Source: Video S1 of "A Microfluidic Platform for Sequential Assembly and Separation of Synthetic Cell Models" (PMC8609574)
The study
The authors make cell-sized lipid vesicles (GUVs) on a chip by octanol-assisted liposome assembly (OLA), which also produces octanol droplets, and test a downstream module meant to purify the vesicles. There are no living cells.

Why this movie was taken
It tests the module on freshly made DOPC:DOPG (3:1) GUVs. The OLA mixture and an isosmotic washing solution meet at a Y-junction, pass through a narrow pinched segment (20 µm wide, 40 µm high, 80 µm long by design) and enter a broadened section leading to five branch channels (outlets I-V). The red lipid dye Liss Rhod PE is in both the octanol phase and the GUV membrane; in the matching figure panel this dye is what is imaged. Single greyscale view; channel walls are also visible, so some transmitted light is probably present (not stated). 10x objective. No clock or scale bar; the frame interval for this movie is not given.

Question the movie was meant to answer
What paths do vesicles and octanol droplets take after the pinched segment, and do they differ?

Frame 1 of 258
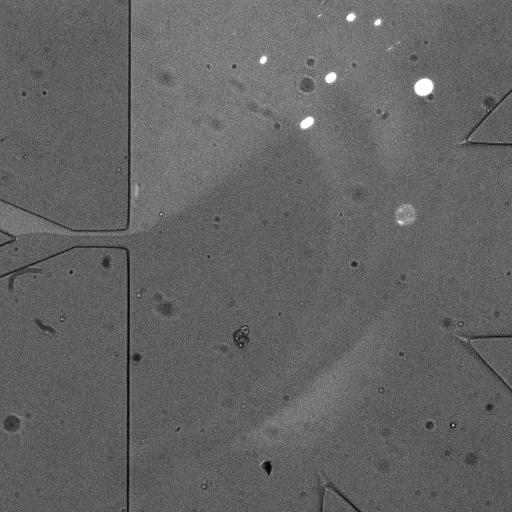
This is a sorting device for synthetic cell models. Octanol-assisted assembly produces GUVs, each a DOPC:DOPG bilayer around an aqueous core, along with octanol droplets left over as by-product. Liss Rhod PE labels both, but it fills the whole octanol phase and only the vesicle membrane, so droplets should shine solid and GUVs stay dim. The module probably works by pinched-flow fractionation: washing solution presses the mixture against one wall, a larger particle's centre sits farther from that wall, and the broadening streamlines magnify the offset. The test is whether this size difference sends vesicles and droplets to different outlets.

Flow already looks established. A brighter stream, presumably the OLA mixture with dispersed dye, is squeezed along the upper wall of the pinch by the darker washing solution and fans out along the upper side. Solid-bright droplets lie in that upper region; most are small and elongated along a slanting direction, probably motion blur. One is much larger and lies closer to the central outlet. The single dim, patchy sphere facing the central branch is most likely a GUV; its bright spots could be attached octanol or clustered lipid. At roughly 25-30 µm it is wider than the 20 µm pinch, so it probably deformed to pass. One frame suggests separation but shows no paths.

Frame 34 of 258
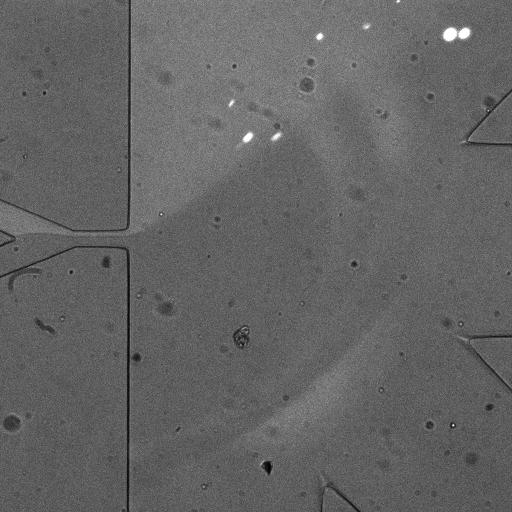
The module is now carrying vesicles and octanol along different paths. The first GUV passes the upper divider into the central branch, and a second, dim and smooth with a slightly brighter rim, follows almost the same gently rising track into it. Over the same interval, the solid-bright droplets keep to the upper side and leave above that branch. The largest, a touching pair, run deepest: they follow the inner edge of the dye-bearing stream and spill slightly into the washing solution before climbing past the divider. That fits pinched-flow sorting by size, but the order is loose, because one sizeable droplet climbs steeply while a pair of smaller ones follows the stream's edge. The unchanged stream boundary indicates steady flow.

Both GUVs are wider than the pinch, roughly 25-30 µm against 20 µm. They probably squeezed through, which the soft bilayer and 40 µm height allow. A vesicle filling the width would be centred and leave on a central streamline. Their passage is not seen. Glare from saturated octanol may enlarge the droplets' apparent size, and two GUVs are a small sample.

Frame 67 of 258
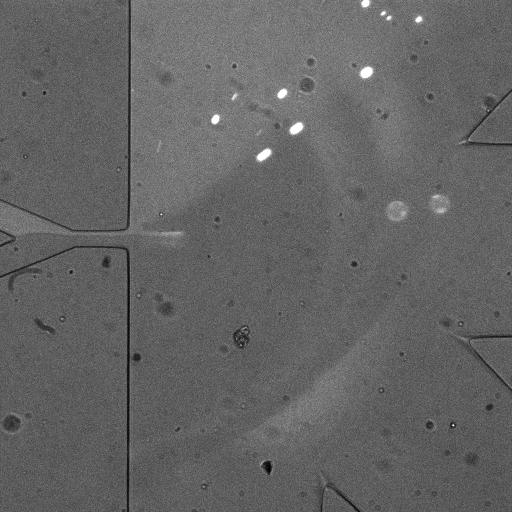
The module delivers a run of GUVs to the central branch while octanol keeps leaving along the upper side. Three round, dim vesicles cross in succession: one enters the central branch before two more follow close together, so the route now repeats across five GUVs. All are round downstream although wider than the pinch, suggesting that the bilayers tolerate the squeeze and relax without bursting.

Another body, probably a GUV, is leaving the pinch as a long, dim smear. The brighter line on its upper edge could be a lipid cluster or residual octanol carried by the membrane. Vesicles smear at the exit and sharpen farther out, and they cover less distance per frame, because the flow slows as the channel widens.

Octanol droplets stay in or along the upper stream, and their size order is loose: large ones often follow its inner boundary, yet some run deeper than smaller neighbours. Different heights in the 40 µm channel or crowding in the pinch might explain this.

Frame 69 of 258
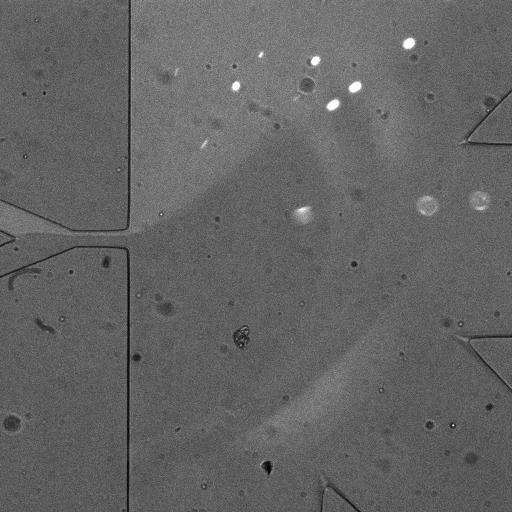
The body that was smeared at the pinch exit now resolves into a round, dim GUV, confirming the earlier guess and making it the sixth heading for the central branch. It slows as the flow spreads, so the long smear was mostly motion blur, although some real stretching in the pinch can't be excluded. Yet it covers about twice the distance per frame that earlier GUVs covered at the same place, and it runs some 20-25 µm closer to the octanol-bearing stream.

The difference probably lies in its membrane, which carries a bright Liss Rhod PE cap on the side facing that stream. OLA vesicles mature by shedding a side-attached octanol pocket (PMC4735860), so this is probably a pocket that never fully detached, although a lipid-rich patch is possible. Buoyant octanol could lift the vesicle into faster flow if plain GUVs ride near the floor. If it is octanol, it would ride into the GUV outlet.

Farther out, the two leading GUVs draw apart and speed up slightly, as expected where flow converges into the central branch. Octanol droplets diverge from them: the larger ones move obliquely toward the upper outlets, while the smallest climb more steeply, though the size order remains imperfect.

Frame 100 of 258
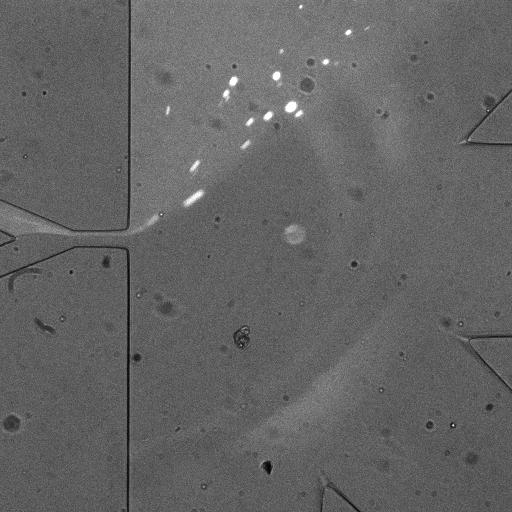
The module keeps octanol and vesicles apart even as the octanol load fluctuates. Droplets leave in uneven bursts: a large one passes amid a loose cloud of small, faint fragments, the stream then thins, and a dense train follows. The fragments may be tiny octanol droplets or lipid debris, and they too drain toward the upper side. Even in the dense train, droplets of different sizes follow or stay above the inner edge of the dye-bearing stream, and none is seen entering the washing solution around the GUV path.

The GUV with the bright Liss Rhod PE cap passes below the upper divider into the central branch still carrying it, so any attached octanol would contaminate the purified vesicles. It stays about twice as fast as plain GUVs and gains on the one ahead, while running about 30 µm nearer the octanol side than they do.

After a gap with no GUVs, a seventh crosses, round and intact. It is nearly the same size as the capped one but keeps to the slower, more axial track of the first five, so the cap, rather than vesicle size, probably shifted the other.

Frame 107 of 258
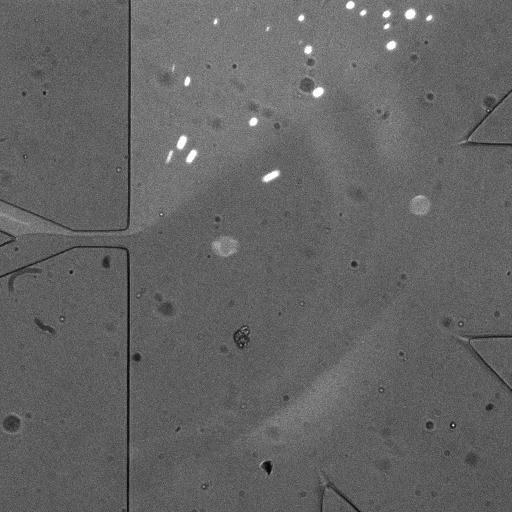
The sorting loosens when a GUV and octanol droplets go through the pinch almost together. An eighth GUV emerges with several droplets close by. One of these runs about 40 µm below the inner edge of the dye-bearing stream, deeper into the washing solution than any octanol so far. Others in the group climb steeply, well inside the stream. These droplets look similar in size, so size alone can't explain the split. A GUV that fills the pinch probably diverts flow around itself and jostles its neighbours, scattering them across streamlines.

The GUV itself leaves slightly below the pinch axis, as earlier vesicles did, so the crowding has not visibly displaced it. It stays intact, though still a little elongated, through blur or incomplete relaxation.

The stray droplet is still climbing, so it may yet miss the central branch. Meanwhile, the seventh GUV slows as it drifts to the central opening, nearer its upper divider, and the earlier octanol train leaves along the upper side.

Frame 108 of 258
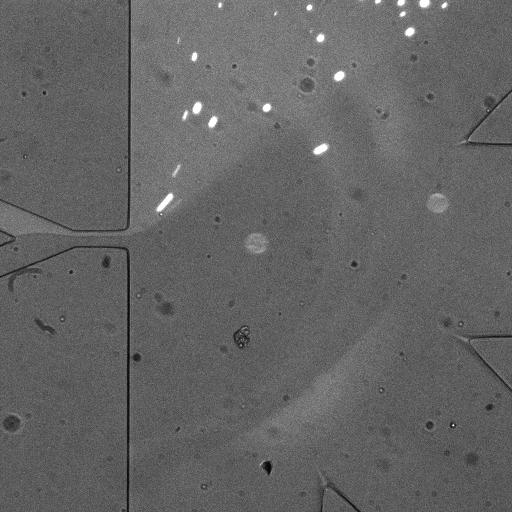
The stray octanol droplet is now likely to miss the GUV outlet: it keeps climbing obliquely and its path points above the upper divider, while the eighth GUV moves almost straight toward the central branch. The crowding seen in the last interval therefore probably shifted the droplet between streamlines without mixing it into the vesicle fraction, though its exit isn't yet visible.

Speed separates the particles too. The stray droplet covers nearly twice the distance of the GUV although it is farther out, and about three times that of a rounder octanol droplet at a similar distance above it. Neighbouring droplets on both sides outrun that slow one, so sideways position alone can't explain it. It probably rides near the floor or ceiling, where flow is slow; octanol's buoyancy favours the ceiling. The GUV may lag because it rides near the floor. Its width alone can't explain the lag, since the capped vesicle was nearly as wide and crossed about twice as fast.

The GUV has lost its elongation and stays intact. Behind it, a new octanol droplet leaves the pinch inside the dye-bearing stream, so the split resumes.

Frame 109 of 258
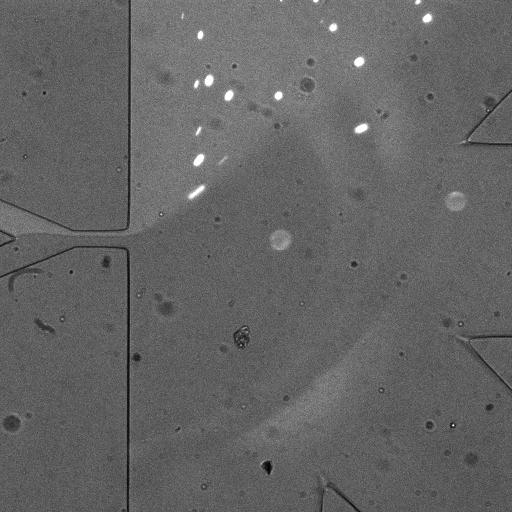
The stray octanol droplet has almost escaped the vesicle route: still climbing obliquely, it is now higher than the tip of the upper divider, so it should leave by an upper outlet. It remains nearly twice as fast as the eighth GUV and almost three times as fast as the slow octanol droplet. That steady difference supports particles riding at different heights in the channel.

The intact eighth GUV travels almost along the axis of the pinch and central branch, while the seventh, also round, reaches the mouth of that branch below the divider.

The octanol droplet behind the eighth GUV climbs steeply into the dye-bearing stream. A newly emerged droplet now runs along that stream's inner edge, as does a faint, slender particle, perhaps a tiny octanol droplet or lipid debris. This fast particle runs deeper than the larger climbing droplet, so octanol's size order remains imperfect although GUVs and octanol still diverge.

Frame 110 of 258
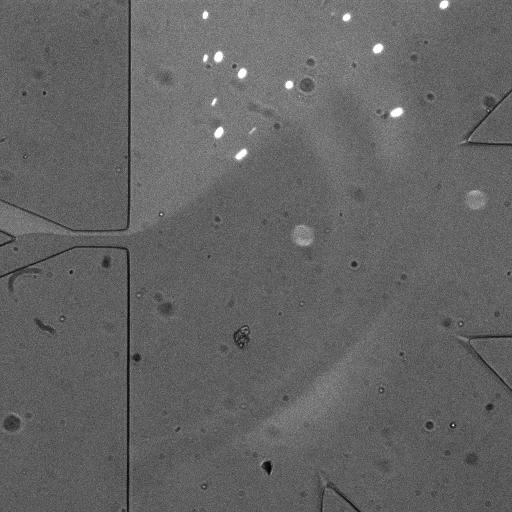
The module has now delivered the seventh GUV: still round, it moves past the tip of the upper divider into the central branch. Meanwhile, the stray octanol droplet climbs farther above that tip, so the pair that got jostled together is probably heading for different outlets. The eighth GUV remains intact and drifts slightly upward, which moderates my "along the axis" description. It still aims well below the divider, and the seventh followed a similar drift and entered in the upper half of the branch.

The octanol droplet on the inner edge of the dye-bearing stream catches up with the steeper-climbing one, having started well behind. It slows as it spreads outward, and its blur shortens to match. Streamlines nearer the stream's edge probably run faster than those by the side wall, although height in the channel may add to this. No new particle leaves the pinch, and the stream boundary holds, so the flow remains steady between bursts.

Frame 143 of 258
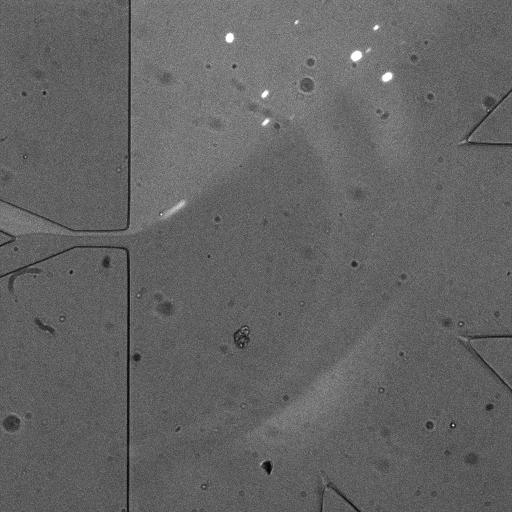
The module completes the separation of the jostled pair: the stray octanol droplet passes above the upper divider and leaves by an upper outlet, while the eighth GUV, still round, drifts slightly upward and enters the central branch along nearly the same track as the seventh. The vesicle's advance per frame stays roughly constant. A brighter arc of Liss Rhod PE shows on its membrane, perhaps a lipid patch or a trace of octanol. It lies on the side away from the octanol stream, so such patches don't simply point toward octanol.

No further GUV appears, while octanol arrives in a line along the stream's inner edge, thins to a few small droplets, then surges with several large ones. Supply from assembly is therefore probably irregular, whereas the unchanged stream boundary points to steady flow. No octanol is seen on the GUV route.

Size order is again imperfect: a large droplet now lies deep in the dye-bearing stream while smaller ones run nearer its edge. The dimmer streak just beyond the pinch is probably fast, motion-blurred octanol, since it is too narrow for the GUVs seen so far.

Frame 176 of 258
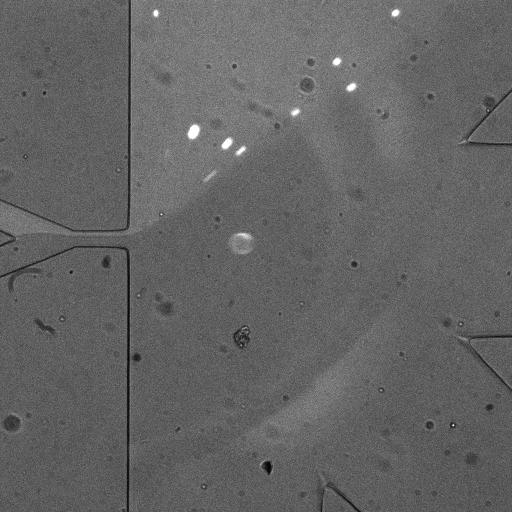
The module meets its hardest octanol load so far and still keeps octanol off the GUV route. The largest octanol droplet yet emerges at the head of a tight train and runs in the washing solution, its centre about 30 µm beyond the stream's edge, deeper than its smaller followers. It then climbs past the upper divider toward an upper outlet, well clear of the central branch. Those followers fan out above it, as size-based sorting predicts.

This droplet looks nearly as wide as a GUV, yet the two take different paths, and the droplet moves about twice as fast. Glare from saturated octanol probably exaggerates its size: if it really filled the pinch, it should leave near the axis as GUVs do. Different deformability or height in the channel might also contribute.

A ninth GUV then crosses, intact, slightly below the pinch axis and facing the central branch, with a brighter Liss Rhod PE arc toward the octanol stream. Among the octanol that leaves the pinch with it, a larger droplet climbs more steeply than smaller ones along the stream's edge, so octanol's own size order again fails, perhaps through crowding beside the vesicle.

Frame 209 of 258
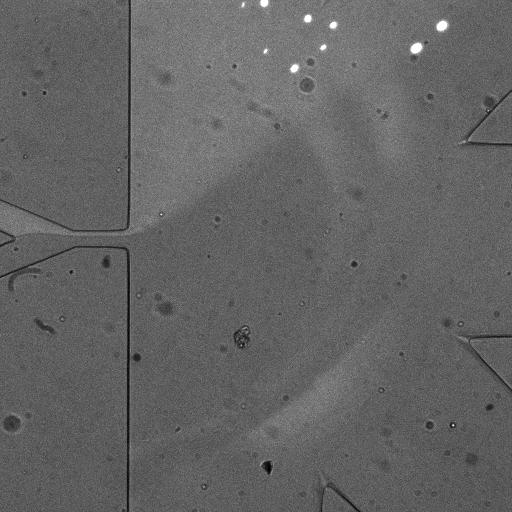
The module delivers its ninth GUV: the vesicle stays round, drifts upward across the pinch axis, and reaches the mouth of the central branch well below the upper divider, then is gone. The seventh and eighth drifted the same way, so a small imbalance among the outlets probably draws slightly more flow upward. Its bright Liss Rhod PE arc still faces the octanol stream partway across, so a lipid patch or octanol trace may again have gone with it.

Octanol surges, thins, then surges again without entering the GUV route. Size sorting is clearer now: large droplets, often in pairs, run along the dye-bearing stream's inner edge and pass above the divider, while most smaller companions fan out closer to the side wall. Exceptions persist, with some small droplets tracing that edge during the lull. Large edge droplets appear to outrun the GUV, as in earlier intervals.

No tenth GUV is seen, and the pinch outlet is clear of particles, which fits intermittent supply from assembly under steady flow.

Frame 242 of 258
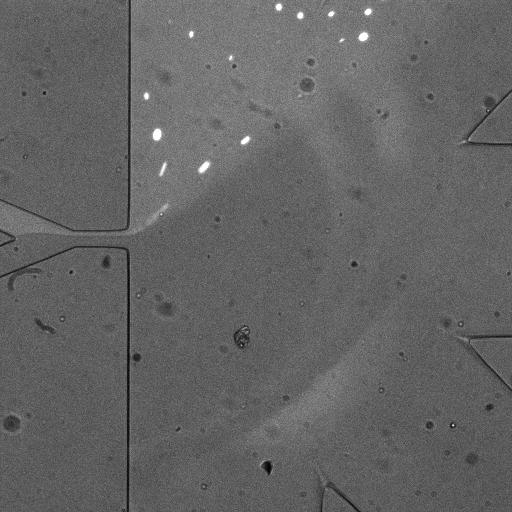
The module handles octanol alone in this interval: no tenth GUV is seen, so the central-branch result still rests on nine vesicles. Octanol first arrives as a few isolated droplets, one large one skirting the washing solution, then as dense trains, and all of it stays on the upper side, clear of the GUV route. The unchanged dye-bearing stream again points to uneven supply from assembly under steady flow.

My last note called the size sorting clearer, but large droplets now twice climb steeply beside the side wall, while similar or smaller ones follow the stream's inner edge. Because this steep route recurs without a GUV nearby, vesicle jostling can't be its only cause. These droplets look rounder than their streaked neighbours, so they may be slower, perhaps riding near the ceiling.

At the pinch exit, the latest octanol smears into a faint streak that bends along the stream's edge, probably tracing its path within one exposure. Octanol and GUV paths thus differ more reliably than octanol paths differ by size.

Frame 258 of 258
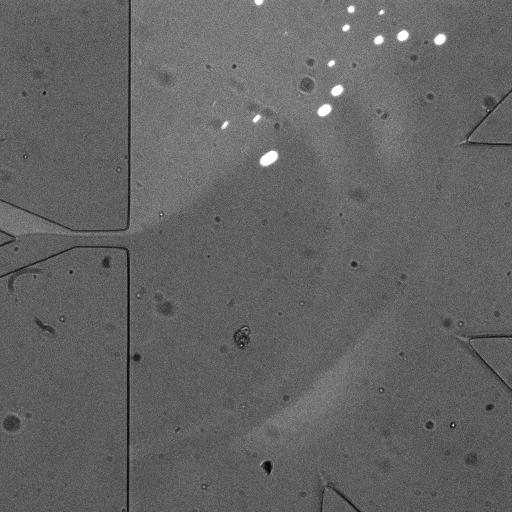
The module ends as it has run for much of the movie, steering octanol to the upper side with no tenth GUV seen. After a lull, a dense burst emerges beside the dye-bearing stream's inner edge. The faint streaks at the pinch exit become compact, solid-bright droplets farther out, supporting the view that they were fast, blurred octanol.

The burst's larger droplets start close together but draw apart as they travel, the one nearest the washing solution leading, probably because diverging streamlines magnify small offsets. One large droplet again climbs steeply and lags, so height in the channel probably still matters alongside size.

A very large droplet now lies just inside the washing solution, with smaller ones deeper in the stream, as size sorting predicts. Similar predecessors climbed past the upper divider, but its exit isn't seen.

Across the sampled frames, nine intact GUVs faced or reached the central branch while octanol consistently turned upward. Octanol carried on vesicle membranes remains the main doubt about purity.

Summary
The module carries GUVs and octanol droplets along different streamlines. Washing solution squeezes the dye-bearing OLA mixture against the upper wall of the pinch. A small particle can stay near that wall, while a larger one has its centre farther away, and the broadening magnifies the offset. This is probably how sorting works. Times are frame numbers because no interval is given.

Flow was already established at frame 1, and the stream boundary then held steady. Nine GUVs, dim and round downstream, crossed and passed into the central branch at about frames 6, 20, 57, 70, 73, 74, 110, 121 and 189. None was seen bursting, and no tenth appeared. The sixth carried a bright membrane cap, moved about twice as fast as the others and ran about 20–30 µm nearer the octanol. Solid-bright octanol came in irregular bursts and turned upward. Around frames 106–114, a droplet that left the pinch beside the eighth GUV strayed into the washing solution, then passed above the upper divider. The largest droplet took a similar route at frames 154–166.

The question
Yes, the paths differ. GUVs crossed almost straight, drifting slightly upward, into the central branch, whereas octanol droplets fanned obliquely toward the upper outlets. Frames 69, 109 and 176 show both routes together. Frames 110–114 show the seventh GUV entering the central branch and the stray droplet passing above the divider. No octanol droplet among roughly 125 tracked entered the central branch.

The movie answers clearly for paths but only partly for purification. Just nine GUVs crossed, most of each outlet lies outside the field, and octanol may travel attached to membranes. Size may drive the GUV–octanol split, but it was not varied independently of particle type. Octanol's own size order was weak, and the largest droplet looked almost as wide as a GUV yet went to an upper outlet. Glare, deformability or height in the channel may contribute.

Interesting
GUVs appear about 25–30 µm wide against a 20 µm pinch, yet are round and intact downstream (frames 69, 109). Bilayers may deform into the 40 µm height and relax without rupture. I'm confident about survival, less about the squeeze, which wasn't resolved. High-speed imaging inside the pinch, with an encapsulated dye to detect leakage, would test this.

Some GUVs carry bright Liss Rhod PE caps or arcs (frames 69, 118, 176). These may be lipid-rich patches or octanol pockets, which OLA vesicles normally shed as they mature (PMC4735860). The strongest cap went with a faster, shifted track, as buoyant octanol might cause by lifting the vesicle into faster flow, but this is one vesicle and the cap's identity is a guess. Confocal imaging with a separate octanol-selective dye, and chemical assay of the central outlet, would distinguish them.

Some large octanol droplets climb steeply and move slowly while smaller ones follow the stream's edge (frames 176, 226, 244). Buoyant droplets may ride near the ceiling, or crowding may shift them in the pinch. The pattern recurs, so I'm moderately confident in it, but the cause is a guess. Focus-resolved tracking and dilute droplets of known size would separate these explanations.

